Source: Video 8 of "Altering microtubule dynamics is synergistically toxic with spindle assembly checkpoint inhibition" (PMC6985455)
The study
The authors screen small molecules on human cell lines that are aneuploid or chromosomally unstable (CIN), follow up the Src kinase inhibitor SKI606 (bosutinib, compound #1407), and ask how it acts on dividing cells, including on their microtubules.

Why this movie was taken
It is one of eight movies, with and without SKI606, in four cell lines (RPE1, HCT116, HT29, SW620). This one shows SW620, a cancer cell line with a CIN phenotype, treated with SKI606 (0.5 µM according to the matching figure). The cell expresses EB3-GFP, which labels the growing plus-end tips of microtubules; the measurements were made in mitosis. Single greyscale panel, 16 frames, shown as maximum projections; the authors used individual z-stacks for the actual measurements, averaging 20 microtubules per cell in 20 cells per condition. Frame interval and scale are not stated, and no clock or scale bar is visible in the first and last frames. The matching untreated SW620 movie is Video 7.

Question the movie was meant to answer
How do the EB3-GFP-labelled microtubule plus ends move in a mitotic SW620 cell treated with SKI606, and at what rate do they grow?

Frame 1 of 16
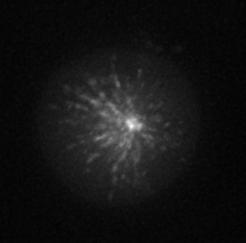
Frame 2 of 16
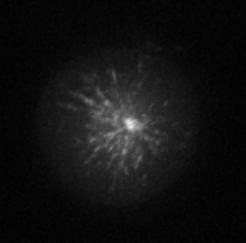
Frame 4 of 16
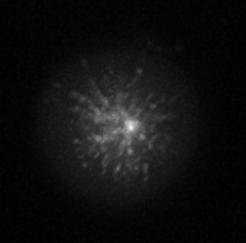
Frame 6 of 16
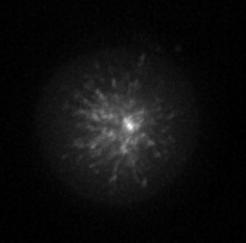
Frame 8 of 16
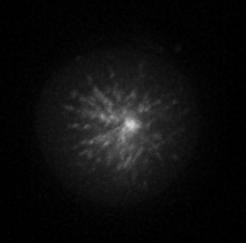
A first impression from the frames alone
Projected comet advance falls by about a third in this treated cell. Seen, from the earlier measurements: the comets as a set advance about 6% of the cell's radius per frame early and about 4% late, with the decline strongest away from the focus. Measured the same way, Video 7 stays near 6%. Inference: SKI606, light damage, falling tubulin supply or a tilting array could each cause it. Fading signal alone should not shorten steps, unless it removes the fast outer comets from the sample. The background describes averages per cell, so a change within one recording could be missed. One cell of each kind, with unknown intervals, cannot show a drug effect.

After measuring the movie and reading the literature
Microtubule tips seem to slow during one recording
In 1 of 6 filmed cells, a drug-treated cancer cell, the growing microtubule tips move outward about a quarter less per frame by the end of a 16-frame movie, but the flat projected images cannot say whether growth slowed, the array turned in depth, or the fastest outer tips dropped out of view.

Two limits come first. The deciding test, growth speed in three dimensions, cannot be run on maximum projections. The most direct available test, following single comets, pointed downward (median 5.06 to 3.16 px per frame) but was not significant (50 tracks, p = 0.19).

What is seen, in 1 of 6 cells, is a fall in the outward advance of the comets as a set. Each cell holds one radial aster. In the treated SW620 cell the step falls from 4.31 to 3.32 px per frame, 5.5 to 4.2% of cell radius. After following the moving focus and removing stationary signal, the last third runs at 0.75 of the first, interval 0.67-0.86. The fall is deep in the outer band (0.51) and not significant near the focus (0.87, 0.78-1.01). The difference from each of the five other cells is clear of zero in the whole and outer bands. So "about a third" is near the upper end and "mainly away from the focus" is right. Video 7 is steady overall, as the first reader said, but its outer band falls to 0.88; untreated HCT116 reaches 0.91 by that measure, though not by trend.

Even fading does not produce this. Selective loss of the fastest outer comets could produce part: in simulation it spares the centre and lowers the outer band to 0.78-0.88, not 0.51. Outer comets do thin out here, yet two cells that do not slow overall lose them too. Simulated tilt or folding slows the centre at least as much as the edge, unlike the movie, although bending out of plane was not simulated. All four directions slow after recentring.

The cause is therefore untested. I favour true slowing in this one cell (about 45%), then geometry (27%) and selective loss (18%). Light is a candidate, since EB1-marked growth slows under illumination in HeLa cells. But treated HCT116 loses more in-cell signal and keeps its speed. A drug effect is unlikely on this evidence: neither of the two other treated cells opened slows, and RPE1 was not opened.

The paper shows one average per cell (Fig 5F), and its Methods, review history and supplements mention no trend in time. What is left as new is a single-cell observation. It would matter only if the z-stacks of the 20 cells per condition showed the same fall.

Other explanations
Geometry, the aster moving, tipping or bending in depth: about 27%. For: the focus moves about 5 px while the body moves about 2.6 px; outer comets thin out. Against: simulated tilt of 20 degrees has almost no effect (0.99), and larger tilts or folds slow the inner band at least as much, unlike the movie. Curved microtubules bending out of plane, or loss from the stack in z, were not simulated.
Selective loss of the fastest outer comets: about 18%. For: removing the fastest 30-60% of comets from the outer array in simulation spares the inner band (1.00) and lowers the outer to 0.88-0.78, the right pattern. Against: too small for 0.51, and 0.92-0.95 overall against 0.75; outer peaks fall in V3 and V6 without whole-array slowing.
SKI606 effect: about 6%. Against: 0 of 2 other treated cells opened slow; the milder outer declines are in untreated cells; the paper reports a higher mean rate with drug.
Even fading, fixed features or lateral drift: together about 2%; tested and excluded as main cause.
Uneven frame interval: about 2%; should affect all bands alike.
Falling tubulin supply: a form of true slowing, untested.

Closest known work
Nearest: PMC4611486 (Wäldchen 2015, passages opened). EB1-YFP growth in HeLa falls 11% under weak 488 nm readout, 19% to 40-50% with added 640 nm light. Same: growth reported by an EB protein falls with illumination. Differs: before-and-after medians at known dose, not a mitotic aster. Left as new: one mitotic SW620 cell whose projected advance falls within a recording, strongest outside, cause unknown.
PMC7808936 (passages opened): same kind of per-cell EB3-GFP average in mitosis; no within-recording trend in the passages read.
PMC8606533 (passages opened): EB3 comet velocities; cells with significant bleaching discarded; no decline in the passages read.
Ertych 2014: method source, not in the open collection.

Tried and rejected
Even-dimming test could not address preferential loss of fast comets, so that was simulated and the rival was raised from part of 5% to 18%. Geometry was lowered from 40% because simulated tilt and folding gave the wrong radial pattern. An earlier reading that outer-comet loss supports this cell's slowing was dropped, since V3 and V6 lose outer peaks too. Uncentred quadrants suggested right-sided slowing, which evened out after recentring. Comet width (3.51 to 3.26 px) cannot separate slowing from foreshortening. Stationary ridges in kymographs led to the subtraction used in checks.

